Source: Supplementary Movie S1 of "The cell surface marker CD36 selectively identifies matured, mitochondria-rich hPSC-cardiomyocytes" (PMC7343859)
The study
The authors differentiate human pluripotent stem cells (embryonic and induced lines) into heart muscle cells (cardiomyocytes) in culture, sort them by how much of the fatty acid translocase CD36 they carry on their surface, and compare the high (CD36hi) and low (CD36lo) populations in structure, electrical activity, calcium handling and metabolism.

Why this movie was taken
It is part of the calcium-handling comparison and shows live CD36hi cardiomyocytes; a companion movie shows CD36lo cells. Single panel, one green channel on black. Green is the cytosolic calcium signal, presumably brighter when calcium rises; the text available does not name the indicator. Calcium was compared in cardiomyocytes from the H7 embryonic stem cell line, so these are probably H7-derived; the exact line and day of differentiation are not stated for this movie. No drug or electrical pacing is mentioned for it. 75 frames; frame interval and total duration are not given and no clock is printed. A white scale bar is at lower right, length not stated.

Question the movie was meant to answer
Do the cytosolic calcium signals of these cells change over time, and if so how often, how strongly and in which cells?

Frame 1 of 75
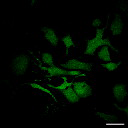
These are heart muscle cells derived from human pluripotent stem cells and sorted for high surface CD36, a fatty acid transporter whose abundance may track metabolic maturity. In cardiomyocytes generally, an action potential opens L-type calcium channels, and the entering calcium triggers a larger release from the sarcoplasmic reticulum through ryanodine receptors. Calcium then binds troponin C and permits contraction, until SERCA pumps it back into the store and the sodium-calcium exchanger expels it. Stem-cell-derived cardiomyocytes often fire spontaneously, so with no pacing mentioned, the movie asks whether these cells cycle calcium on their own, and whether they do so together or separately.

The cells are sparsely spread, some spindle-shaped, some branched and some rounded. Many stand apart, while a few in the central group touch or nearly touch and could be coupled through gap junctions, though that is a guess. Calcium indicator fills most cell bodies at a low to moderate, fairly even level, with no obvious wave front inside any cell, so most are probably between transients. The thin cells near the centre are brighter, but indicator loading or cell thickness could explain that as well as higher calcium. Only change over time within each cell will separate resting level from activity.

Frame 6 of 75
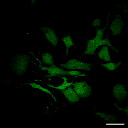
None of the cells fires a calcium transient over these frames, and all but one hold steady within the grain between neighbouring frames. The brighter thin cells near the centre hold the same level throughout, which favours thickness, dye loading or a steady calcium difference over a transient caught midway. In a resting cardiomyocyte, SERCA and the sodium-calcium exchanger generally balance calcium leak and keep cytosolic calcium low, so most cells are probably in that state, between beats or not beating. The exception is the long cell at the centre: calcium in its broad half creeps up by about 15% from frame 3 to frame 6 while its other half stays level. A small local leak or release from the sarcoplasmic reticulum could do this, though the change is only a few times the grain. Without a frame interval, the length of this pause is unknown, and a transient shorter than one interval could be missed.

A small bright spot in that same cell stays in place from one frame to the next. Calcium sparks in cardiomyocytes usually fade within tens of milliseconds, so this is more likely indicator trapped in an organelle, though frame timing would be needed to settle it.

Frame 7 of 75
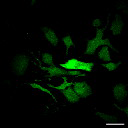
The long cell at the centre fires a calcium transient: between one frame and the next its cytosolic calcium rises from resting level to several times brighter along its whole length, so it was resting between events in the earlier frames. With no pacing mentioned, a spontaneous action potential opening L-type channels and triggering sarcoplasmic reticulum release is the likeliest cause. A spontaneous calcium wave sweeping the cell within one interval would look similar.

Signal saturates in the broad part of the cell, so the true peak is hidden. The other half is dimmer and mottled, perhaps because it is thinner and organelles exclude the indicator, or because release there is uneven or lagging.

No neighbour rises with it, not even the thin cells lying just beneath it across a narrow dark gap. This cell therefore acts alone here, which argues against effective gap-junction coupling to them. Shortening is not evident yet.

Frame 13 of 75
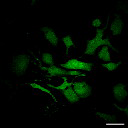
The long central cell completes its calcium release and then clears most of it. Calcium reaches saturation in the half that lagged at frame 7 one frame later, so that half was still rising. This supports delayed or uneven release over a fixed difference in thickness or organelles.

Much of the cell is clipped until about frame 10, but its thin margin is not, and there calcium peaks at frame 8, more than sixfold above rest. It sags by about a third to frame 12 and then halves in one step to frame 13, still above rest. The rise takes one or two frames and the decline several, as expected when release is abrupt and removal depends on pumping, probably by SERCA and the sodium-calcium exchanger. The slow sag before the steep fall could mean that calcium entry or release continues, for example during a long action potential, while removal has already begun. An indicator close to its own ceiling would also flatten the early part.

The cells beside it stay at baseline throughout, strengthening the case that it fires alone. The small rounded cell above the branched one brightens modestly at frame 13, perhaps starting its own transient. The firing cell shows no clear shortening.

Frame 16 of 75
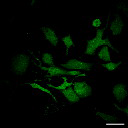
The long central cell finishes clearing its calcium and returns to about its resting level, ending its first recorded transient. Its signal drops steeply by frame 14, then more gradually to frame 16. This tapering decline fits removal by SERCA and the sodium-calcium exchanger, which slow as cytosolic calcium falls. The small bright spot reappears in the same place once the surrounding signal fades, so it outlasts the transient, which strengthens the case for trapped indicator over a calcium spark.

The small rounded cell above the branched one brightens further at frame 14 and stays up through frame 16, so the change at frame 13 was real. Its rise is weaker than the central cell's and has not yet reversed, probably a separate, slower calcium release or entry. Dark round patches now stand out inside it, perhaps vacuoles or lipid droplets that exclude the indicator; a local shift in focus could add to this.

The cells between these two stay at baseline, so nothing here suggests that activity spread from one to the other.

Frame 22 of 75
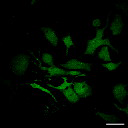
The small rounded cell above the branched one now clears its calcium, so its rise was a transient with a complete recovery. It peaked at frame 15 at about three times its resting level, falls from frame 17 and is close to its starting level by frames 21 to 22, probably through SERCA and the sodium-calcium exchanger. Its rise took about three frames against one or two in the central cell, so release or entry there builds more slowly. The event as a whole is not longer: it stays above half height for about four frames, against about six in the central cell. The dark patches inside it become harder to see as calcium falls, consistent with compartments that exclude the indicator.

The long central cell returns fully to rest and does not fire again before frame 22, so its second beat, if there is one, is at least 16 frames after the first. At frame 22, however, its broad half brightens by about a quarter while its other half hardly changes. A local release from the sarcoplasmic reticulum there could be building toward a beat.

The touching lower pair keeps a steady calcium level.

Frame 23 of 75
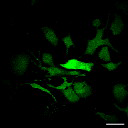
The long central cell fires a second calcium transient, 16 frames after the first began at frame 7, so its release is repetitive. Its calcium reaches near saturation within one frame interval. Such a full-sized rise suggests that SERCA had reloaded the sarcoplasmic reticulum and that the release channels had recovered, though clipping prevents a comparison of true peaks.

The broad half again saturates first while the other half is dimmer and mottled, as at frame 7. It is also the half where calcium had begun to creep up one frame earlier, so release probably starts there. In stem-cell-derived cardiomyocytes, calcium leaving the store can drive inward sodium-calcium exchange current and speed the spontaneous depolarization [PMC6042741]. Such a calcium-assisted pacemaker would fit, though a purely store-driven wave remains possible. The thin far margin now shows because its calcium has risen, so it is not evidence of the cell lengthening.

No neighbour rises with it, including the small rounded cell that fired earlier, so this cell again acts alone. One interval cannot yet show whether its rhythm is regular.

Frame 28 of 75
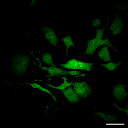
The long central cell completes a second release and then clears much of its calcium, closely repeating its first transient. The half that lagged at frame 23 catches up one frame later, as before, so this regional delay is reproducible. It is probably a difference in where release starts or how tightly it is coupled to the membrane, though thickness may still contribute.

Much of the cell stays near saturation through frame 27 and drops sharply at frame 28, about one frame earlier in the cycle than last time. With clipping and coarse sampling, that difference is too small to call faster removal. SERCA and the sodium-calcium exchanger are the likely route. The unclipped margin again sags slowly from frame 25 before the steep fall, so removal overlaps with continuing entry or release.

The ends are now dimmer than the middle, where the persistent bright spot reappears. Relative to its own resting level, however, each part is still raised about threefold or a little more, so the bright middle mostly reflects a thicker or better-loaded region and not slower clearance. The outline shows no clear shortening, and every neighbour stays at rest, including the small rounded cell that fired earlier.

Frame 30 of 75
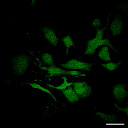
The long central cell clears most of its second calcium load: its signal falls steeply by frame 29 and is nearing resting level at frame 30. Calcium release and removal therefore form a repeatable cycle, probably with SERCA refilling the store and the sodium-calcium exchanger expelling the rest. At frame 30, seven frames after onset, calcium is still about half again above rest. The first event took about nine frames to come close to rest, so the tail probably has further to run.

The thin far margin fades again as calcium falls, supporting the view that its earlier appearance reflected calcium and not lengthening.

The bright spot is still clear at frame 29 but barely distinct at frame 30. This weakens the case for permanently trapped indicator, although a small focus or image-quality change could hide it. The neighbours stay at their own levels, so this cell still appears to act alone.

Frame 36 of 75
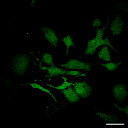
The long central cell removes the last of its second calcium load, rests, and then begins to build toward another release. Its signal falls further from frame 30 to about frame 33, so frame 30 was still on the slow tail. This quiet phase probably lets SERCA finish refilling the store and the release channels recover. From frame 34 to frame 36 calcium in the broad half climbs by nearly half, while the other half rises much less. The same region crept up just before the second beat, so this looks like diastolic release from a local part of the sarcoplasmic reticulum. At frame 36 the cell is 13 frames past its second onset, so an interval like the first 16 would bring another release near frame 39, and this build-up suggests it could come sooner.

No other cell shows a transient above the grain. The small rounded cell has not fired again 23 frames after its onset, so it either cycles more slowly or fires irregularly.

The bright spot in the central cell shows briefly at frame 32 and is then lost in the grain, even at rest. This further weakens the trapped-indicator reading, though a focus shift could hide it.

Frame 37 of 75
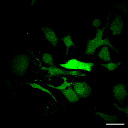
The long central cell fires its third calcium transient, 14 frames after the second and two frames earlier than a repeat of the first interval would predict. Its release is therefore roughly rhythmic, though two intervals are too few to separate true beat-to-beat variation from coarse sampling. The jump to near saturation in one frame suggests that the sarcoplasmic reticulum had again recovered enough for a large release. It follows directly from the slow rise in the broad half. That sequence fits store release helping a spontaneous membrane pacemaker reach threshold, with a periodically overfilled store as the alternative.

The broad half saturates first once more, while the other half is speckled with darker patches and its far margin is dimmer. Together with the earlier build-up in the broad half, this third repeat strengthens the case that release starts there and reaches the other half later.

The neighbours, including those across the narrow gap, show no rise, so the beat again stays within this cell. Its outline shows no clear shortening.

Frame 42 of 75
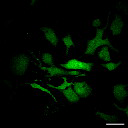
The long central cell completes its third calcium release and begins clearing it on nearly the same schedule as the second. Its signal stays near saturation through frame 40, turns mottled at frame 41 and drops sharply at frame 42, five frames after onset, as in the second cycle. Release and removal, probably by SERCA and the sodium-calcium exchanger, are therefore consistent from beat to beat, although clipping hides the peaks over most of the cell.

The half that fills last at frames 37 to 38 is also the more mottled at frame 41. A thinner region or lower calcium peak could explain both, but neither would explain why calcium crept up in the broad half before the beat. A delay in the far half therefore still seems likely. At frame 42 the middle again looks brighter than the ends, but each part is about three and a half times its own resting level, so no region is clearly slower to clear.

The neighbours stay at rest, including the small rounded cell, now 29 frames past its only onset. The beating cell's outline shows no clear shortening, so mechanical output remains unproven here.

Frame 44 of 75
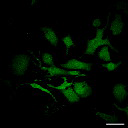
The long central cell clears most of its third calcium load, dropping steeply by frame 43 and then less to nearly its resting level at frame 44. Seven frames after onset, this matches the second cycle, so removal, probably by SERCA and the sodium-calcium exchanger, keeps similar timing from beat to beat. A slow tail may remain, as it did after frame 30. If the last two intervals of 16 and 14 frames are a guide, the next release should fall near frames 51 to 53.

The middle is still slightly brighter than the ends at frame 43, but no distinct bright spot returns as calcium falls, further weakening the trapped-indicator reading.

The other cells still show no transient. Averaged together, they have brightened by about 7% since the start, gradually and without relation to the beats. A slow focus drift is the likeliest cause, though a small rise in resting calcium cannot be excluded.

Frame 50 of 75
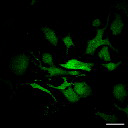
The long central cell first clears the last of its third calcium load, then fires a fourth transient at frame 50. Its signal keeps falling to about frame 46, confirming the slow tail suspected at frame 44, then stays nearly flat through frame 49. The build-up in the broad half before this release is faint, about a tenth and close to the grain, so a large slow rise is not needed before each beat. A spontaneous action potential triggering sarcoplasmic reticulum release fits the abrupt upstroke, although a store-driven wave faster than one frame would look the same.

The onset comes 13 frames after the third, slightly earlier than I predicted. Intervals of 16, 14 and 13 frames differ by more than one-frame sampling can explain if frames are evenly spaced, so the rhythm varies and may be quickening.

This upstroke is caught before it clips. The broad half is already almost four times its resting level and the upper part of the other half only about two and a half times. Since each is compared with its own rest, thickness cannot account for the difference, and release in the far half truly lags or is weaker. In that half the edge facing the thin cells is bright while the opposite margin is dimmer, so the lag is not uniform. All neighbours stay at rest, including the small rounded cell, now 37 frames past its only onset.

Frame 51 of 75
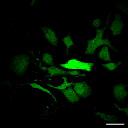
The long central cell completes its fourth calcium upstroke: the half that was mottled at frame 50 now reaches saturation, leaving only the thin, ragged far end dimmer. Calcium was therefore still rising at frame 50, probably as ryanodine receptors released more of the sarcoplasmic reticulum store. The margin facing away from the thin cells also catches up, so its dimness at frame 50 was largely a matter of timing.

Frame 50 caught even the broad half short of full saturation, earlier in the upstroke than at frame 37. Placed at half height, the third interval is about 13.5 frames, close to the 14 before it, which weakens my suggestion that the rhythm is quickening.

The neighbours stay at rest even at this peak, so the release remains confined to one cell. Its ends have not drawn together, so contraction is still not shown.

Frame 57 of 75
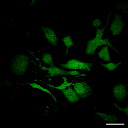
The long central cell finishes its fourth calcium release and clears most of the load, so the same release-and-removal cycle has now run four times. Its signal stays near saturation through about frame 54, the far half dims slightly at frame 55, the whole cell becomes mottled at frame 56, and by frame 57 calcium is still a little more than twice its resting level. The sharp drop falls six to seven frames after onset, against five in the second and third cycles. Much of that difference comes from an onset caught early in the upstroke at frame 50, so it is not good evidence of slower pumping. SERCA and the sodium-calcium exchanger remain the likely route.

The middle again looks brighter than both ends, but all three regions are between two and two and a half times their own rest, so thickness or loading explains most of it. The ends fade without drawing inward, so shortening remains unproven.

No neighbour fires. The silent cells have together brightened by about 11% since the start, still gradually and without following the beats, as expected of a slow focus drift and not of calcium spreading from the beating cell.

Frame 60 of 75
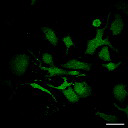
The small rounded cell above the branched one fires again, so its release is also repetitive, but at a much longer interval. Its calcium begins to rise at frame 59 and more than doubles from rest by frame 60, 46 frames after its first onset; the central cell began three new releases in that time. Both of its rises build over at least two frames to a lower level, so its release may be smaller and more gradual, although indicator loading also affects brightness. The dark patches inside it return with the calcium, as before, which favours compartments that exclude the indicator over a chance focus shift.

The central cell clears its fourth load through frames 58 and 59 and is near rest by frame 60. Its second and third beats were not followed by a release in the rounded cell, so the two probably have independent pacemakers.

No other cell changes beyond the grain and the slow common brightening.

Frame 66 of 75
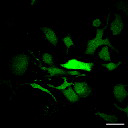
The long central cell begins its fifth release at frame 65, this time caught very early. Calcium is high along the edge facing the thin cells and out to the far end, while the rest is much lower; one frame later nearly the whole cell saturates. Away from that edge the broad half is nevertheless already raised by more than half and the far half by hardly a tenth, and the broad half had again crept up slightly at frame 64. The broad half therefore still leads, as in the earlier beats. The bright edge is the side that was also ahead in the lagging half at frame 50. If the image is scanned line by line toward that edge, an upstroke during the scan would produce this pattern. Alternatively, release may start beneath the membrane there, since human stem-cell-derived cardiomyocytes lack a developed T-tubule network [PMC10060306]. Onset intervals are now about 16, 14, 13 and 15 frames, so the rhythm is not progressively quickening.

The small rounded cell peaks near frames 61 to 62 at about three times its rest, as in its first event. It falls steeply to frame 64 and then slowly, still about a third above rest at frame 66, its dark patches fading with calcium again. All other cells stay at their own levels.

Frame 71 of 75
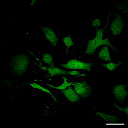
The long central cell completes its fifth calcium release and clears most of the load. It stays near saturation through about frame 69, turns mottled at frame 70 and at frame 71 is still more than twice its resting level. That timing is within about a frame of earlier cycles, so an onset that began along one edge did not noticeably alter removal, probably again by SERCA and the sodium-calcium exchanger.

The ends look dimmer than the middle, as in earlier declines. Relative to rest the difference is small, so a thicker or better-loaded middle explains most of it. The tips dim in place, so shortening remains unproven.

The small rounded cell completes the slow tail of its second transient and is close to baseline by frame 71. The silent neighbours, isolated ones included, have brightened by about 13% since the start, as a slow common drift that does not follow the beats. The beat still appears confined to one cell.

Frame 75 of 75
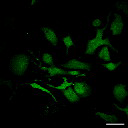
The long central cell clears the rest of its fifth calcium load and ends the movie at rest. Its signal falls most from frame 71 to 73, then little to frame 75, the same slowing tail as before. The middle keeps about a quarter of its excess at frame 73 against less in the ends, so calcium there may leave slightly later at the end of the tail. SERCA and the sodium-calcium exchanger probably drive this removal, and a sixth release at the usual interval would fall after the recording ends.

Cytosolic calcium therefore changes clearly in only two cells. The central cell has five near-saturating transients, 13 to 16 frames apart and at least six- to sevenfold where its thin margin escapes clipping. The small rounded cell has two of about threefold, 46 frames apart. At rest the central cell is dimmer than many silent neighbours, so baseline brightness does not predict activity here. Those neighbours could be quiescent or cycling too slowly to catch; their slow shared brightening is probably focus drift. Beat rate, true peak calcium and any effect of CD36 cannot be judged from this movie alone.

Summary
These CD36hi cardiomyocytes sit at low resting calcium until a cell releases a pulse and then clears it. In related stem-cell-derived cardiomyocytes, spontaneous transients need L-type calcium entry, release from the sarcoplasmic reticulum and reuptake by SERCA [PMC3069979]. The movie shows only the cytosolic result, so those steps are inferred. The long central cell starts transients at frames 7, 23, 37, 50 and 65. Before several of them its broad half creeps up, most clearly at frames 22 and 36. Calcium then rises to near saturation in one or two frames, stays there about three to five frames while the unclipped margin already sags, falls steeply, and is near rest seven to ten frames after onset. With no pacing mentioned, a spontaneous action potential is the likeliest trigger, perhaps helped by local store release; a store-driven wave is possible. The small rounded cell above the branched one produces weaker transients at frames 13–22 and from 59 to about 70. The other cells show no transient, even beside the firing cell at frames 37 and 51. The central cell ends the movie at rest at frame 75, with no clear shortening seen.

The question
Yes, cytosolic calcium changes over time, but clearly in only two cells. The central cell fires five times, 13 to 16 frames apart, rising at least six- to sevenfold where it is not clipped; compare frames 1, 20 and 75 with 37 and 51. The small rounded cell fires twice, 46 frames apart and about threefold (frames 13–16 and 59–62). The movie answers which cells clearly and how often partly, because no frame interval is given and rates cannot be converted to beats per minute. How strongly is answered only partly, because most of the central cell is clipped at its peaks. The silent cells could be quiescent, cycling too slowly, or responding below the grain; together they brighten by about 13% over the movie, probably from focus drift. This movie alone cannot show an effect of CD36. The companion CD36lo movie shows more active cells, but one field of each is no basis for comparing populations.

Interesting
1. The central cell fires alone, without a rise in the thin cells across the narrow gap. In the companion movie, neighbours, including a pair separated by a similar gap, rise within a frame of each other, so joint firing would have been visible here. The isolation probably means there is no effective coupling, but those neighbours could also be inexcitable or not cardiomyocytes; I am confident of the isolation, not its cause. Pacing the field, then staining for troponin T and connexin 43, would separate these.

2. In the central cell the broad half leads all five upstrokes, and it creeps up before the beat, strongly at frames 22 and 36, weakly at 6 and 64, and barely at 49. At frame 50, before anything clips, it has risen almost fourfold and the upper far half only two and a half times, so thickness cannot explain the lag. Local store release feeding the sodium-calcium exchanger could help pace the cell [PMC6042741]; confidence is moderate for the lead and low for the mechanism. The bright edge at frame 65 may be scan timing. The bright middle during decline is mostly its higher resting signal, with only a slight late excess, as slower nuclear calcium might give [PMC6466844]. Fast line scans with a voltage dye, and ryanodine or exchanger block, would test this.

3. The small rounded cell shows dark patches in similar places during both transients. They could be vacuoles or lipid droplets, the latter interesting given CD36's role in fatty acid uptake. I am moderately sure the compartments exclude indicator but unsure what they are. Neutral-lipid staining alongside calcium imaging would identify them.

